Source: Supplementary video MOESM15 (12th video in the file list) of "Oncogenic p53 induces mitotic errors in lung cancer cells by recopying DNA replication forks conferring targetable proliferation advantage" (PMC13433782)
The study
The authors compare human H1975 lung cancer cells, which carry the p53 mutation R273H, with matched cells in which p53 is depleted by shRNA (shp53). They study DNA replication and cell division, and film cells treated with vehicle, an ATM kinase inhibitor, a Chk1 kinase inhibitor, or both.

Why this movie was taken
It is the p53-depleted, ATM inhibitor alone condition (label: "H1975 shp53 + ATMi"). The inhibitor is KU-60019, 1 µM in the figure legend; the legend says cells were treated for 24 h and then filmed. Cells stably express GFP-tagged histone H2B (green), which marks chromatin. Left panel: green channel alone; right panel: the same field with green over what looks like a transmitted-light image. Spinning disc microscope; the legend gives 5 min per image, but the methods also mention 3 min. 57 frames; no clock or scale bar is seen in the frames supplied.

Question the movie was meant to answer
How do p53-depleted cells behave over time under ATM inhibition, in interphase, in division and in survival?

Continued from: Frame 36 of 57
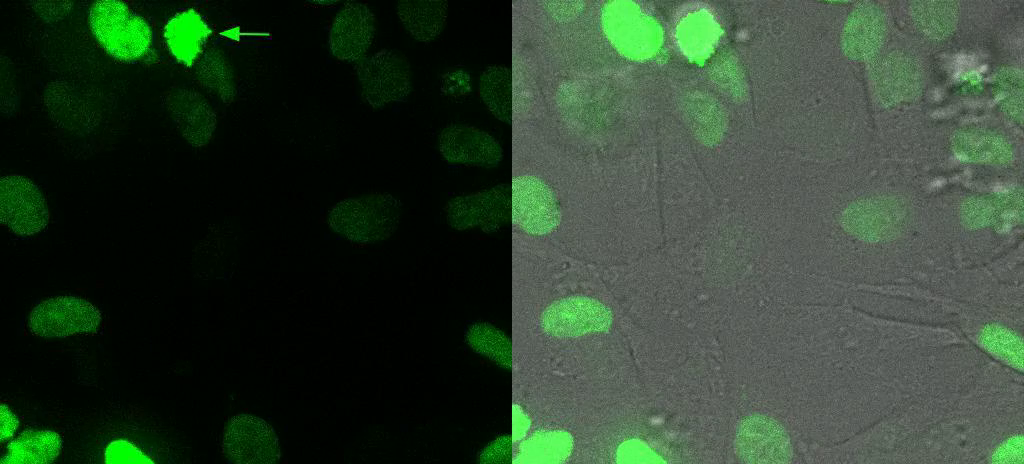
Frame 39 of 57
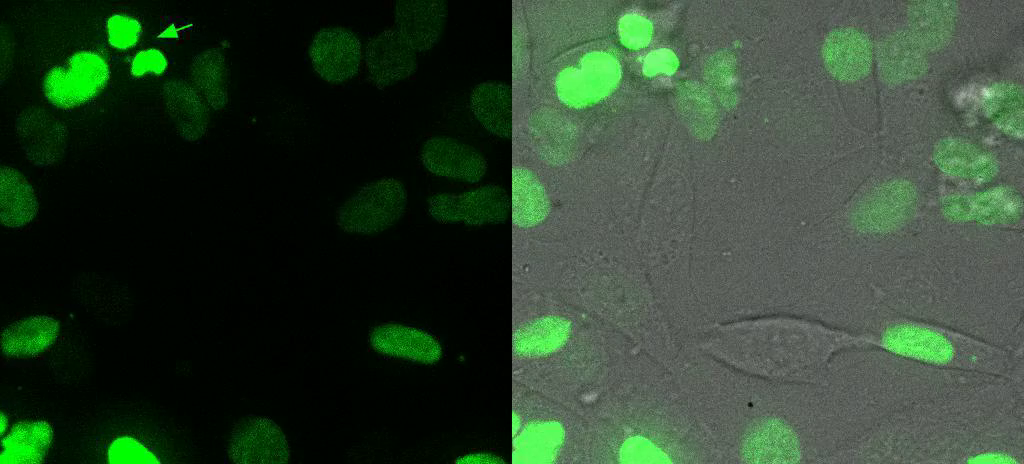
The fourth ATM-inhibited, p53-depleted cell segregates its chromosomes and begins leaving mitosis, so its abnormal starting nucleus did not prevent anaphase. Its condensed mass first lengthens into a knobbly bar, probably a metaphase plate. One compact H2B-GFP set is then in view, with a fainter strand or clump reaching toward the field edge, where its sister probably lies. By the next image both sets are visible, one lobed and one C-shaped, as in telophase. The strand suggests lagging chromatin or a bridge. It no longer joins the sets, but a small body now sits beside the C-shaped set and could become a micronucleus.

The very bright neighbour briefly rounds up, then becomes notched again without condensing its chromosomes, so this was a shape change, not mitosis.

The dim specks of the presumed long-arrested cell disappear, leaving granular, irregular bodies and no rebuilt nucleus. Such bodies were already beside it earlier, so the chromosomes may again be out of focus; death or detachment cannot be excluded.

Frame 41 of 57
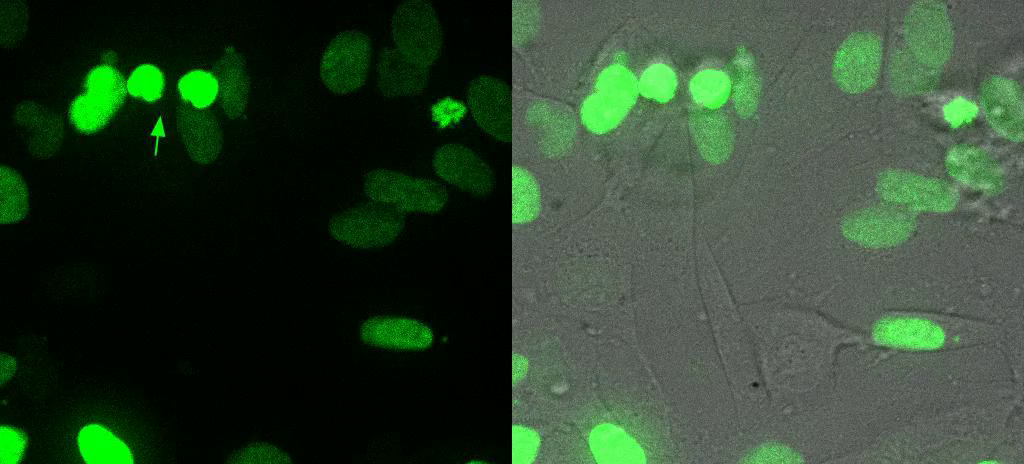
The fourth ATM-inhibited, p53-depleted division yields two living daughters that rebuild their nuclei, although segregation was probably not clean. Their H2B-GFP sets change from lobed and C-shaped telophase masses into rounder nuclei about 40% larger in outline, as expected when chromatin loosens and envelopes re-form. In the first image of this change, a small chromatin bud projects from one daughter toward its sister, and a fainter body lies between them. This placement supports lagging chromatin or a broken bridge. Neither is separate in the next image, where both nuclei have small lobes, so the pieces may have been absorbed or hidden by rotation; a lasting micronucleus is not established.

A spiky, condensed chromosome mass returns at the place of the presumed long-arrested cell, first as specks and then at almost the same size it had at about 120 min. This supports one cell moving in and out of focus, still undivided after a nominal 200 min. Its preserved chromosome outline argues against apoptotic fragmentation, though the disturbed surroundings leave its viability uncertain.

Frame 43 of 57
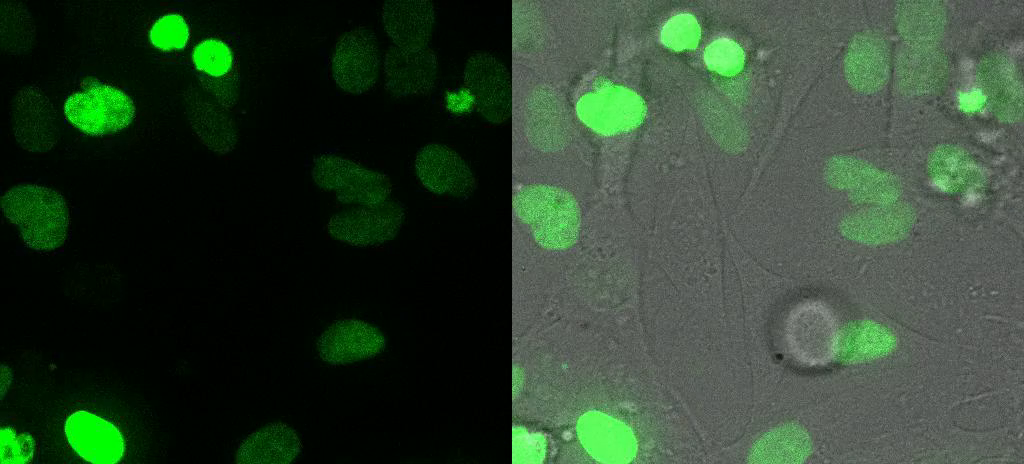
A flat cell without visible H2B-GFP rounds into a sphere within one image and stays round. This is probably mitotic rounding, as in the two unlabelled divisions already seen, though detachment remains possible.

The fourth pair of daughters stays alive and close together. One nucleus shows a central hole that narrows by the next image, probably telophase chromatin, curved around the spindle pole, filling in as it decondenses. No bridge or separate fragment is visible, so the earlier segregation defect leaves no clear micronucleus here. Their bright, bilobed neighbour becomes rounder and mottled but keeps its small bud; prophase is possible, but it rounded earlier without dividing.

At the field edge, one very bright nucleus, probably from the touching pair, changes within one image into a lobed mass with a smooth-rimmed, hollow-looking lobe and dark gaps, in a cell with a granular border. No separate chromosomes are clear, so early mitosis, an irregular lobed nucleus and the start of cell death all fit.

The presumed long-arrested cell still holds a spiky chromosome mass, now smaller, after a nominal 210 min. Focus loss could explain the shrinkage, so its fate remains open.

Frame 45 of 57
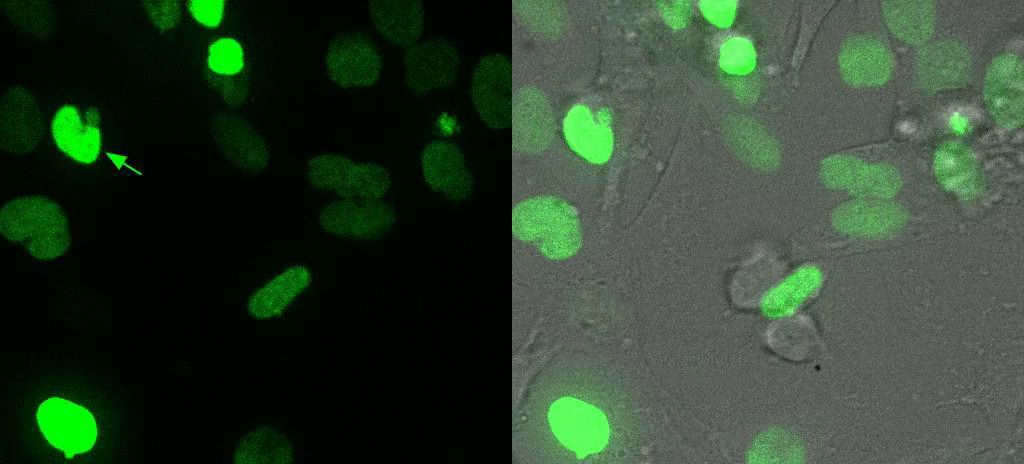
The arrowed cell has not visibly condensed separate chromosomes: its nucleus keeps a smooth edge and becomes more compact. A bright crease first crosses it and then opens as a deep notch, probably a fold in the nuclear envelope. Its mottling is harder to see, but the signal is now saturated and would hide fine texture, so late G2 or early prophase is not excluded. The dimmer chromatin body persists in the notch, as a bud or micronucleus, and its origin was not filmed.

The rounded cell without visible H2B-GFP gives rise to two bodies that begin to flatten, supporting division over detachment. The labelled nucleus between them, probably a first-division daughter, becomes rod-shaped, perhaps squeezed by its neighbours.

The fourth pair's daughters move toward the field edge; the one fully in view stays compact and has lost its central hole, consistent with continued nuclear rebuilding. Another very bright nucleus has a small protrusion, possibly a bleb through weakened lamina.

The presumed long-arrested chromosomes briefly form a broken ring, then a small, dim cluster, still undivided after a nominal 220 min. The very bright nucleus at the edge has almost left view, so its state stays unresolved.

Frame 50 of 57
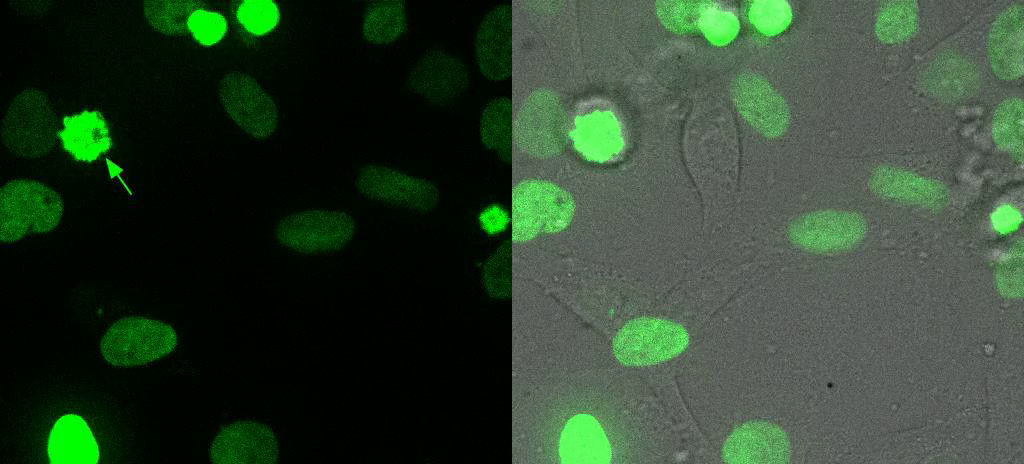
A fifth labelled, ATM-inhibited, p53-depleted cell enters mitosis from an abnormal nucleus. The arrowed cell's notched nucleus becomes mottled as the cell rounds, then resolves into a C-shape of condensed chromosomes, probably just after envelope breakdown. The small chromatin body condenses at the same time, lies beside the main set as short pieces, and is no longer separate in the present rosette. This suggests that micronuclear or bud chromatin entered mitosis in step and was collected by the spindle, although rotation could hide it. Anaphase has not begun.

The fourth pair's probable daughters return to view as separate, compact nuclei without a visible bridge. The two unlabelled bodies flatten, supporting division, and the rod-shaped nucleus between them fills out into an oval, as expected after transient squeezing.

The presumed long-arrested chromosomes alternately vanish and reappear, now as a compact, knobbly mass, still undivided after a nominal 245 min. This favours focus changes over chromatin loss, but the cell's viability remains uncertain.

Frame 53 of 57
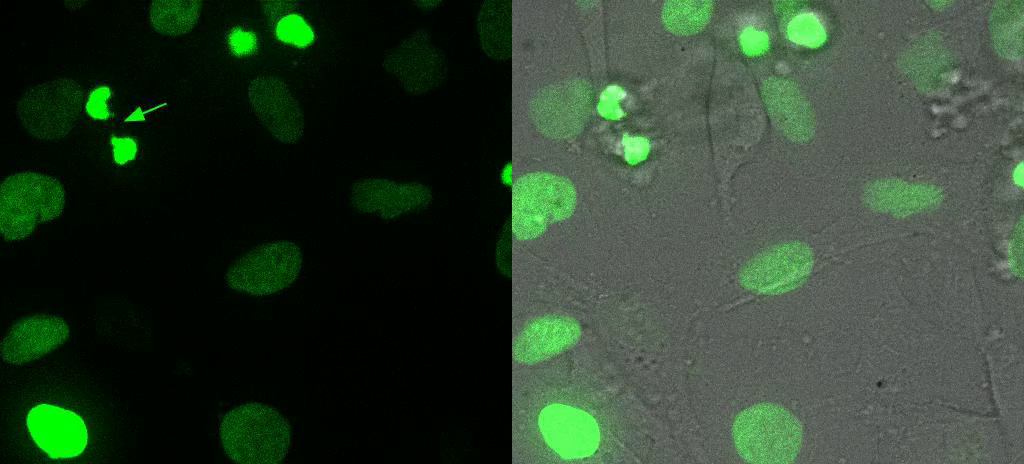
The fifth labelled, ATM-inhibited, p53-depleted cell passes the spindle checkpoint and segregates its chromosomes, but probably not cleanly. Within one image the rosette is replaced by one compact H2B-GFP set, a fainter set partly out of focus and a small clump between them. A speck then remains in the gap, and by the current image small projections from the two sets face each other, suggesting lagging chromatin or a broken bridge. Incompletely replicated DNA or faulty kinetochore attachment could cause this. The earlier satellite body might have supplied the clump, so my suggestion that the spindle had collected it is uncertain. As the sets separate, the cell surface throws out many blebs, far more than in the earlier divisions. Contractile cortex at mitotic exit can bleb, but so can a cell starting to die, so daughter survival is not established.

One probable fourth-division daughter nucleus suddenly looks about 40% smaller, with a blurred edge and an unchanged cell body, most likely because it has left focus. The presumed long-arrested chromosomes show a compact mass, then dim and reach the field edge without visible anaphase by a nominal 260 min.

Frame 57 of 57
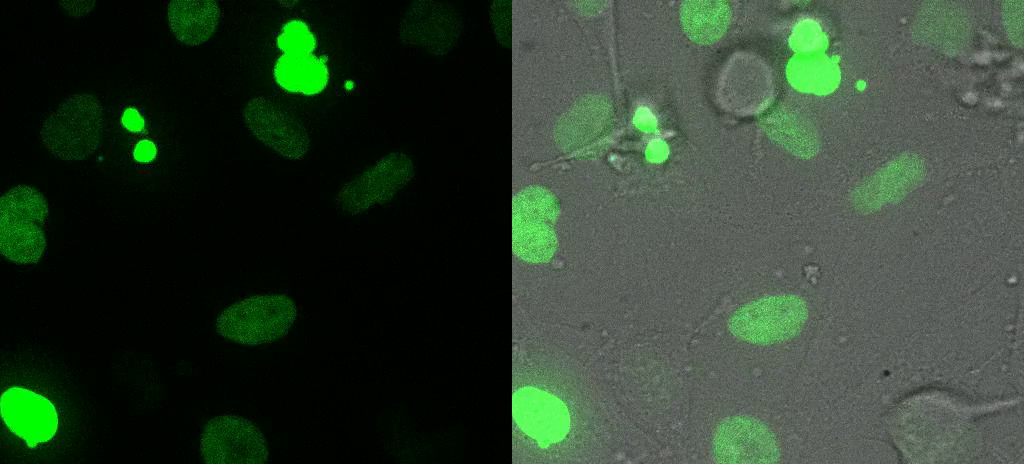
The fifth pair of ATM-inhibited, p53-depleted daughters may be dying rather than entering healthy G1. Their projections retract into two smooth, dense H2B-GFP masses within shrunken, irregular cell bodies. Both have lost nearly 30% of their outline area since they separated, whereas earlier daughters swelled over a similar time, including the equally bright fourth pair. This suggests pyknosis, but delayed decondensation or defocus remains possible. Tiny specks linger near them, supporting imperfect segregation.

The fourth-division daughter that had looked small regains its size. Its sister broadens and becomes lobed as the two press together, and their combined outline grows by about a third, as if the nuclei are flattening as the cells spread. A small chromatin body first seen at the sister's tip moves away from both nuclei, as a micronucleus or expelled fragment.

The long-arrested chromosomes briefly return, then pass out of view: no anaphase was seen, and death remains unproven. An unlabelled cell rounds abruptly, through mitosis or detachment.

Overall, ATM activity is dispensable for mitotic entry and anaphase here, with most cells staying in interphase. This movie alone cannot assign the errors to ATM inhibition.

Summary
H2B-GFP follows chromatin through each cell cycle: chromosomes condense, the spindle attaches and aligns them, checkpoint release lets sister chromatids part, and nuclei re-form. ATM normally signals double-strand breaks; here it is inhibited in p53-depleted cells, while the ATR-Chk1 arm is undrugged. Most cells stayed in interphase, with nuclei that bent and recovered as cells crawled. Five labelled cells divided, with anaphase or telophase first seen at about 40, 90, 145, 185 and 250 min (nominal 5 min per image; the true interval is uncertain and may be longer), and three cells without visible H2B-GFP probably divided too. Resolved chromosomes separated within 2-3 images, as in the three divisions timed in the p53-depleted vehicle movie. The first two daughter pairs rebuilt nuclei, and one third-division daughter probably did; a first-division daughter was followed as an intact nucleus for at least 150 min. The fourth and fifth divisions, from abnormal nuclei, showed probable lagging chromatin or bridges, and the third a fainter streak. The fourth pair's nuclei swelled; the fifth pair's shrank by nearly 30%. One cell, already mitotic at the start, showed no anaphase for at least 130 min, probably about 260 min; its chromosome mass kept a similar size whenever it was in focus, and its fate is unresolved.

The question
The movie answers partly. In interphase, most ATM-inhibited, p53-depleted cells keep intact nuclei, though some are lobed or accompanied by small chromatin bodies (frames 8, 16, 33, 41). In division, cells enter mitosis and separate chromosomes without normal ATM activity (frames 6-10, 16-19, 27-30, 35-39, 48-53), with one prolonged arrest (from frame 1) and probable missegregation in two divisions (frames 38-40, 51-53), possibly a third (frame 30). Survival is mostly good within the filmed window, but the last daughters may be dying (frames 53-57). There was no widespread death. Very bright or lobed nuclei also occur in vehicle movies, and a vehicle-treated cell with mutant p53 shows chromatin bridges in anaphase, so these features are not specific to ATM inhibition. With one field per movie, drift and focus loss, error rates and the separate effects of p53 loss and ATM inhibition cannot be judged.

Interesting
1. One cell stays in mitosis while others divide quickly. A persistent unattached kinetochore or cohesion fatigue could explain this. In HeLa and other cells, loss of ATM weakens the spindle checkpoint (PMC8924061), so a long arrest here suggests that the checkpoint can still hold with ATM inhibited, if the drug acts fully. Arrest is well supported to about 130 min; later identity is likely but not certain. Label kinetochores, Mad1 and tubulin, track in three dimensions, and test whether Mps1 inhibition releases it.

2. The two probable missegregations arise from very bright, lobed nuclei with satellite chromatin bodies. In the fourth cell such bodies probably accompanied the nucleus for about 90 min before mitosis; in the fifth the body condenses with the main chromosomes. In RPE-1 cells, chromatids from micronuclei often build poor kinetochores and missegregate without delaying mitosis (PMC6051344), which would fit the normal timing here. These cells may instead be polyploid or express excess H2B-GFP, although an equally bright vehicle-treated cell rebuilt smooth nuclei. Confidence is moderate for the association (two cases), low for cause. Measure DNA content, label lamin and centromeres, and follow lineages, including cells with low reporter.

3. The fifth daughters bleb heavily at division and then shrink into dense, smooth chromatin, possibly post-mitotic death from damaged or unbalanced genomes. Confidence is low to moderate because filming ends. Film longer with caspase and membrane-permeability reporters, and compare daughters of clean and faulty divisions.

